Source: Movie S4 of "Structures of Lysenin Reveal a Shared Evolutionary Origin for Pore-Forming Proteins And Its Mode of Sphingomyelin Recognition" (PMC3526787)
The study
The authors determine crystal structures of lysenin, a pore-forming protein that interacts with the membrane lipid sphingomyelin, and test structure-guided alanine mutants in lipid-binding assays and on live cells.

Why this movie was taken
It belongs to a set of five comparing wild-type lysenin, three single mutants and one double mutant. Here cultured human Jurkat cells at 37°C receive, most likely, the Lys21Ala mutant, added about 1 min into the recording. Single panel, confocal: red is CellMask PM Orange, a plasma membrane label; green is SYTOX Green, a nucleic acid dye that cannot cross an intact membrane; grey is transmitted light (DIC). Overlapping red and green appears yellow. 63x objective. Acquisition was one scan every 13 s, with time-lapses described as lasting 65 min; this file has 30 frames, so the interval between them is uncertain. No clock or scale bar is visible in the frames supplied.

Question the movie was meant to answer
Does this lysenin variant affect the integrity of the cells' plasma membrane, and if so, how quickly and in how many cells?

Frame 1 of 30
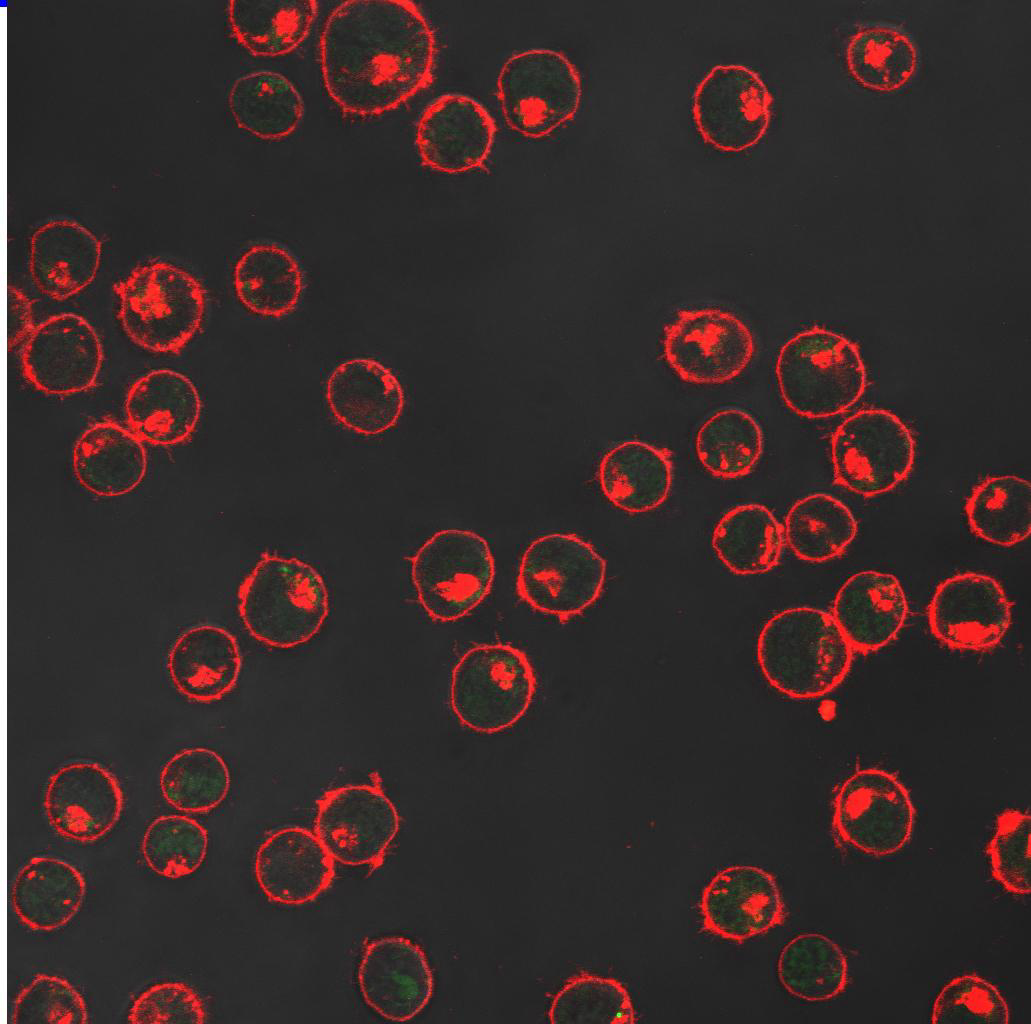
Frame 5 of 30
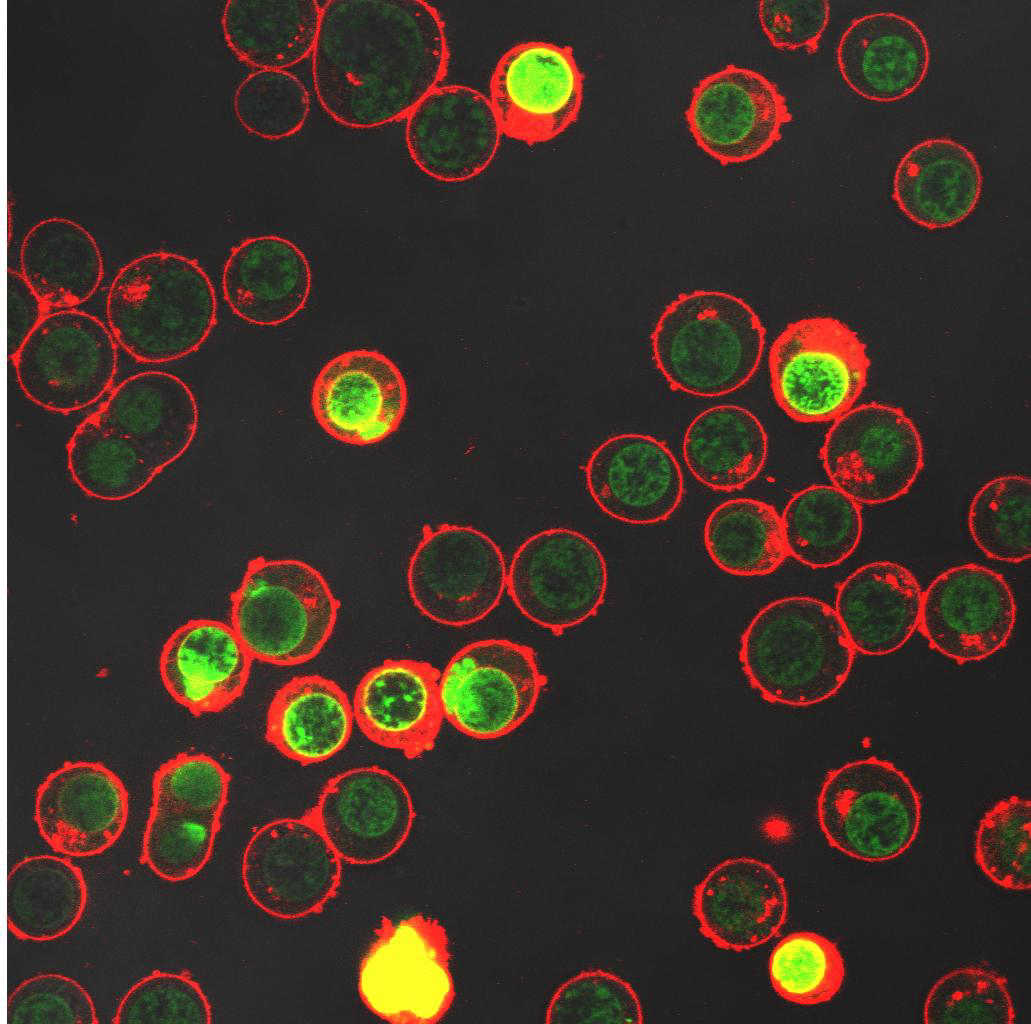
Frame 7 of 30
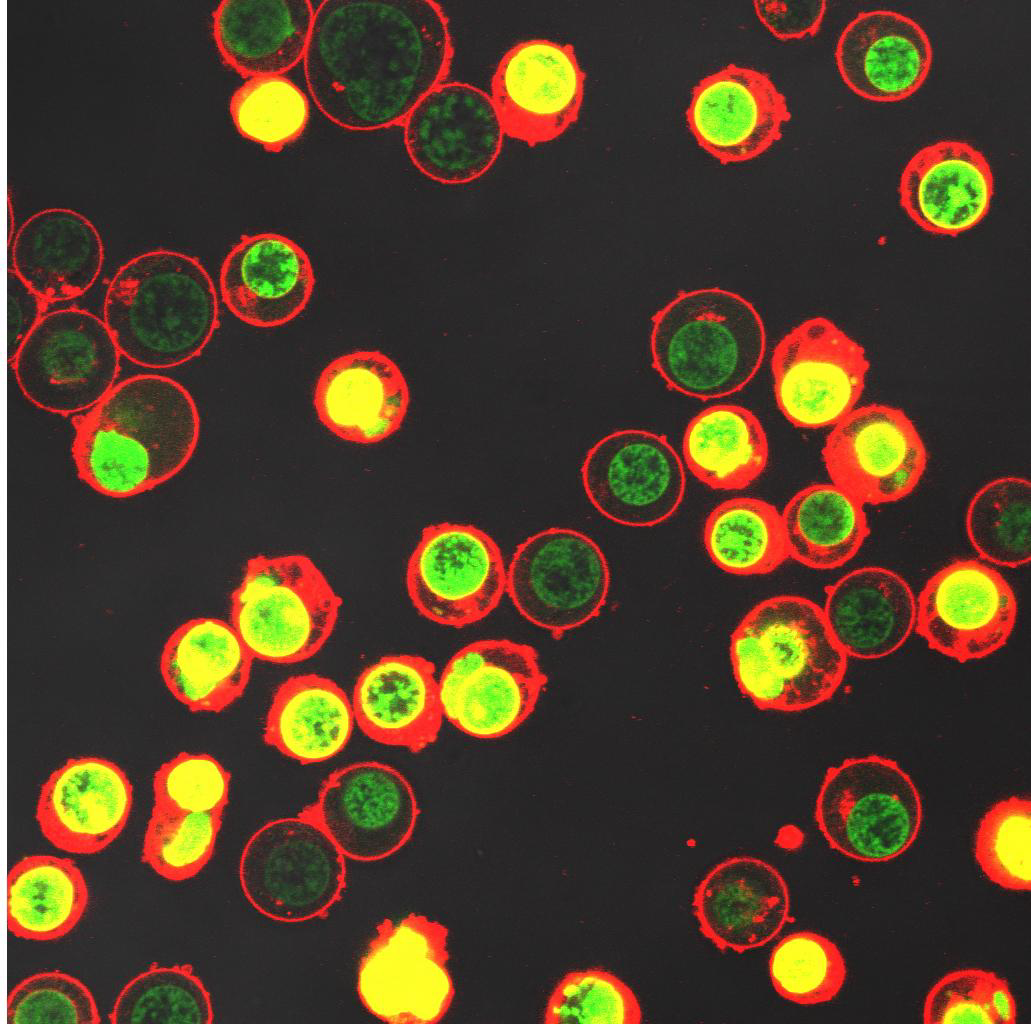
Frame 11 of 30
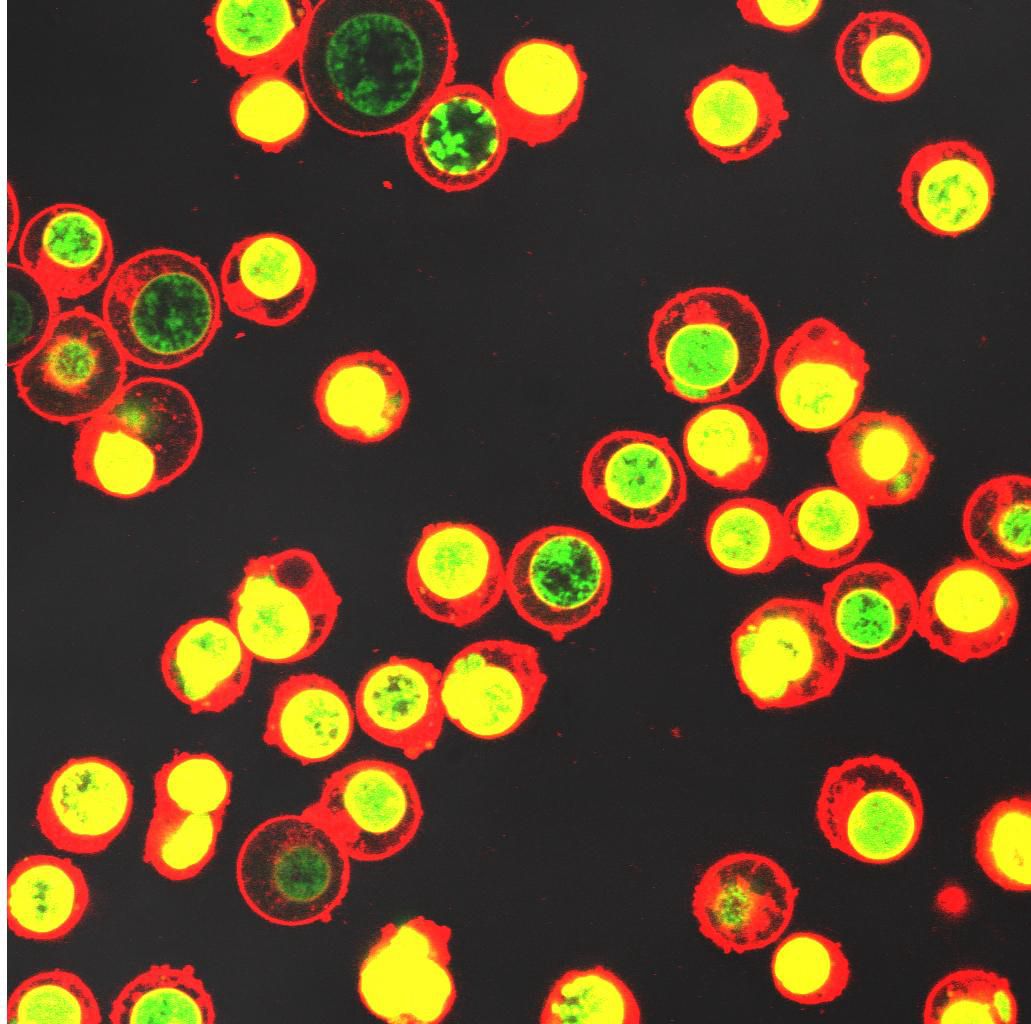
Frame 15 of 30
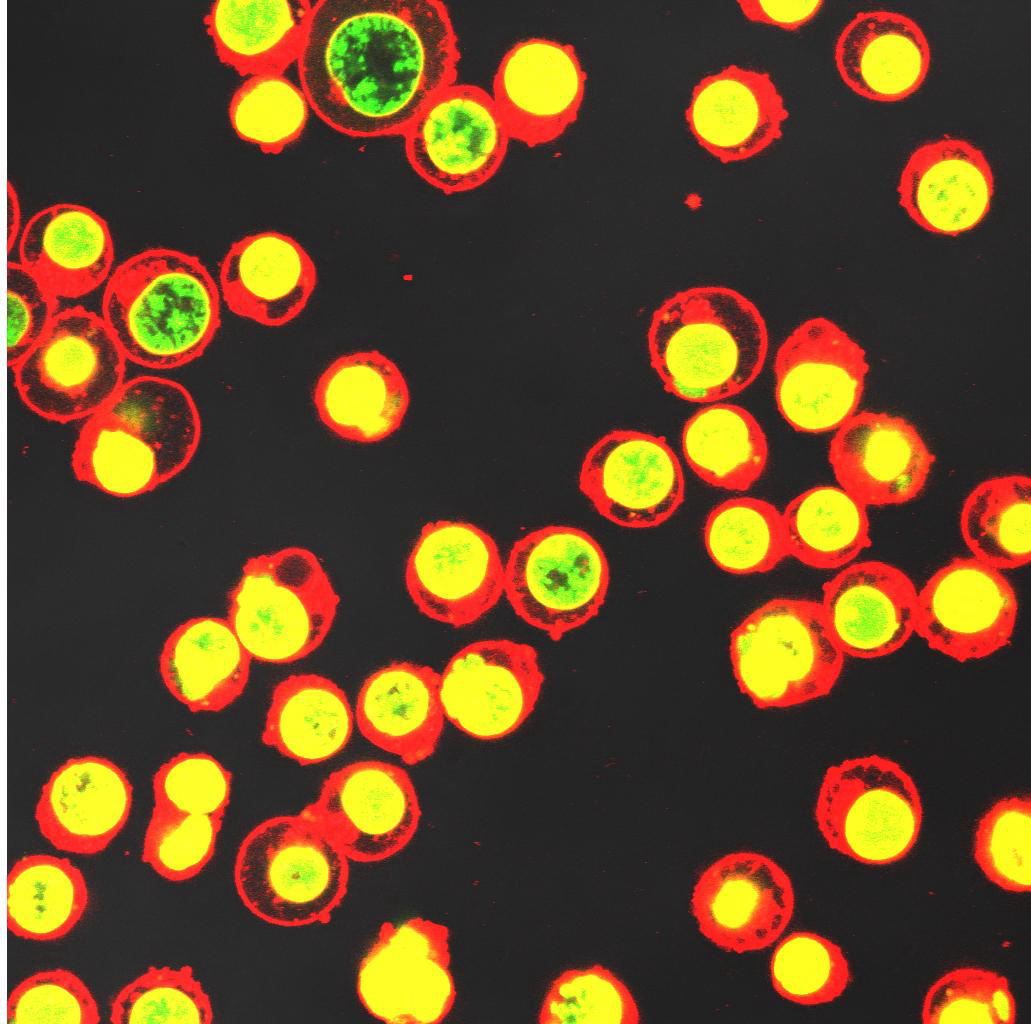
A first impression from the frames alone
Nuclei that eject a side mass tend to look smooth, while nuclei that stay whole look clumped. Seen: at frame 5 the central cells with a bright mass beside the nucleus mostly have evenly stained chromatin in the nucleus or the mass. Adjacent cells breached in the same frame, with round nuclei and no mass, show bright clumps, dark gaps and a bright rim. In the large right-cluster cell the nucleus shrinks as the mass appears at frame 7. One nucleus beside the central group is clumped yet also has a smooth mass, so the split is a tendency. Known: chromatin compaction depends strongly on ions, and decondensed chromatin can swell. Inference: cells may take one of two routes at breach, chromatin decondensing and bursting the envelope, or chromatin condensing inside an intact envelope, perhaps set by the local Ca2+/Mg2+ and osmotic history or by cell-cycle stage.

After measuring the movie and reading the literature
Burst nuclei look only slightly smoother than whole ones
When the pore-forming protein opened these cells, 9 of 35 scored nuclei clearly pushed out a lump of DNA-stained material, and the 5 of those that could be measured looked a little less grainy than the usual whole nucleus; a second movie agreed, a third did not, and the way the dye enters may explain part of it.

The tests that would decide the mechanism, an envelope or histone marker, a z-stack and altered ions, cannot be run on this file. The tests that can be run mostly go against two chromatin routes: texture before breach does not predict a lump (p=0.20 and 0.52), and the third movie, with only two measurable cases, points the other way.

What is seen is simple. As the toxin variant opens these Jurkat cells, SYTOX Green fills the nuclei, and beside some a bright lump appears in the same frame. Nuclei round in frame 4 have lumps in frame 5, and the large right-hand cell gains one at frame 7. Clear lumps occur on 9 of 35 scored nuclei here. Chromatin squeezed through a torn envelope is the natural reading, but it is inferred, and an out-of-plane lobe is not excluded.

The first reader saw smooth nuclei with lumps and clumped ones without. I scored lumps from late, saturated outlines and measured texture separately. Fine texture is lower with a lump here (0.274 against 0.365, p=0.009; 5 of 5 below the intact median, though 4 more could not be measured) and in the Glu128Ala movie (0.273 against 0.391, p=0.013; 7 of 8). This holds across disc sizes at finer scales, mostly not at a coarse one. It fails with Gln117Ala (0 of 2). Plain contrast and dark gaps show no difference, and including doubtful lumps removes the effect in this movie. Clumped nuclei with lumps exist. It is a shifted average with overlap.

Texture also depends on how fast and how far dye has filled a nucleus (rho 0.57 and -0.46). Allowing for this leaves p=0.077 and 0.066 singly and 0.005 for the two pooled. The simplest account is that rupture speeds dye entry and adds haze, with some real loosening possible.

A side lead: cells swell before breach in the three single-mutant movies, and lumps occur in 9/35, 10/32 and 3/49 nuclei, against 0/27 in the wild-type movie, where no swelling was seen. But the 3/49 movie swells too, one further wild-type nucleus may bear a small lump, and there is one movie per protein. Untested.

The paper reports timing and extent of dye entry only; Figure 4B prints the lumps unremarked, and supplementary Figures S3-S4 show no cells. Swelling chromatin that bursts envelopes is established in neutrophils. What remains new is the setting and a weak, confounded correlation.

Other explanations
1. Chromatin decondenses first and bursts the envelope (the reader's two routes), about 20%. For: smoother at breach in two movies; chromatin swelling ruptures envelopes in neutrophils. Against: no pre-breach difference; clumped nuclei carry lumps; mmc7 goes the other way; textures show a shifted average with overlap, and two classes were not demonstrated.
2. Measurement effect only (saturation, haze, dye gradient, one optical section), about 20%. For: 4 of 9 lump nuclei unmeasurable, coarse measures null. Against: survives brightness adjustment and a change of disc size.
3. Pre-existing lobe or second body, about 5% for the main cases. For: likely for the two-body cell at lower left (786-843,184-195), which is among the 9; lobed nuclei in mmc4. Against: others were round one frame earlier; an out-of-plane lobe is not excluded.
4. Prior cell swelling strains nuclei; compatible with the leading explanation and untested. For: inner cell diameter 57 to 70 px in main and 54 to 77 in mmc6 by frame 5, v 62 to 53 in wild-type mmc4 by frame 3, with lumps 9/35 v 0/27 (Fisher p=0.004) and 10/32 v 0/27 (p=0.001). Against: mmc7 cells swell too (62 to 73 px by frame 7) yet only 3/49 have lumps (v mmc6 p=0.004); diameters are medians of changing cell sets (mmc6 frame 6 reads 54); one movie per protein; mmc4 leaves out 5 ambiguous and 5 lobed, cut-off or dying nuclei, one of which (318,649) may bear a small lump.

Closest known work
Nearest opened: PMC6138659 (passages). Same: chromatin swelling tears the lamin layer, then the plasma membrane. Differs: neutrophils, about an hour, enzyme-driven, no clumped-versus-smooth comparison. PMC3694102 (opened, passages): Ca2+/Mg2+ compacts and chelation loosens chromatin in permeabilised HeLa cells; supports the ion premise, no herniation. PMC11883270 (opened, passages): nuclear blebs have lower DNA density whatever their lamin B; other causes, not toxin lysis. Not opened, search text only: PMC11988277, PMC8933507, PMC12904361 and PMC12341634 (chromatin hernias in migrating neurons). What is left as new: nuclear lumps forming at breach by a small pore-forming toxin in Jurkat cells, with a weak texture link; no lysenin or other pore-former paper describing it was found.

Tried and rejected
Null or adverse: plain contrast, dark-gap fraction, pre-breach texture; gaps once filled; coarse high-pass scale; mmc7 in every version; nuclear shrinkage as a general mark. Continuous silhouette excess: rho -0.34 p=0.09 main, -0.46 p=0.005 mmc6, -0.06 p=0.69 mmc7, -0.17 p=0.46 mmc4. Breach time does not differ by lump (p=0.17, 0.19, 0.75). No duplicated frames in main. Many measures were tried without correction; one observer scored lumps after seeing earlier frames, so not strictly blind. Needed and impossible here: lamin or histone label, z-stack, ion and osmotic changes, cell-cycle marker.

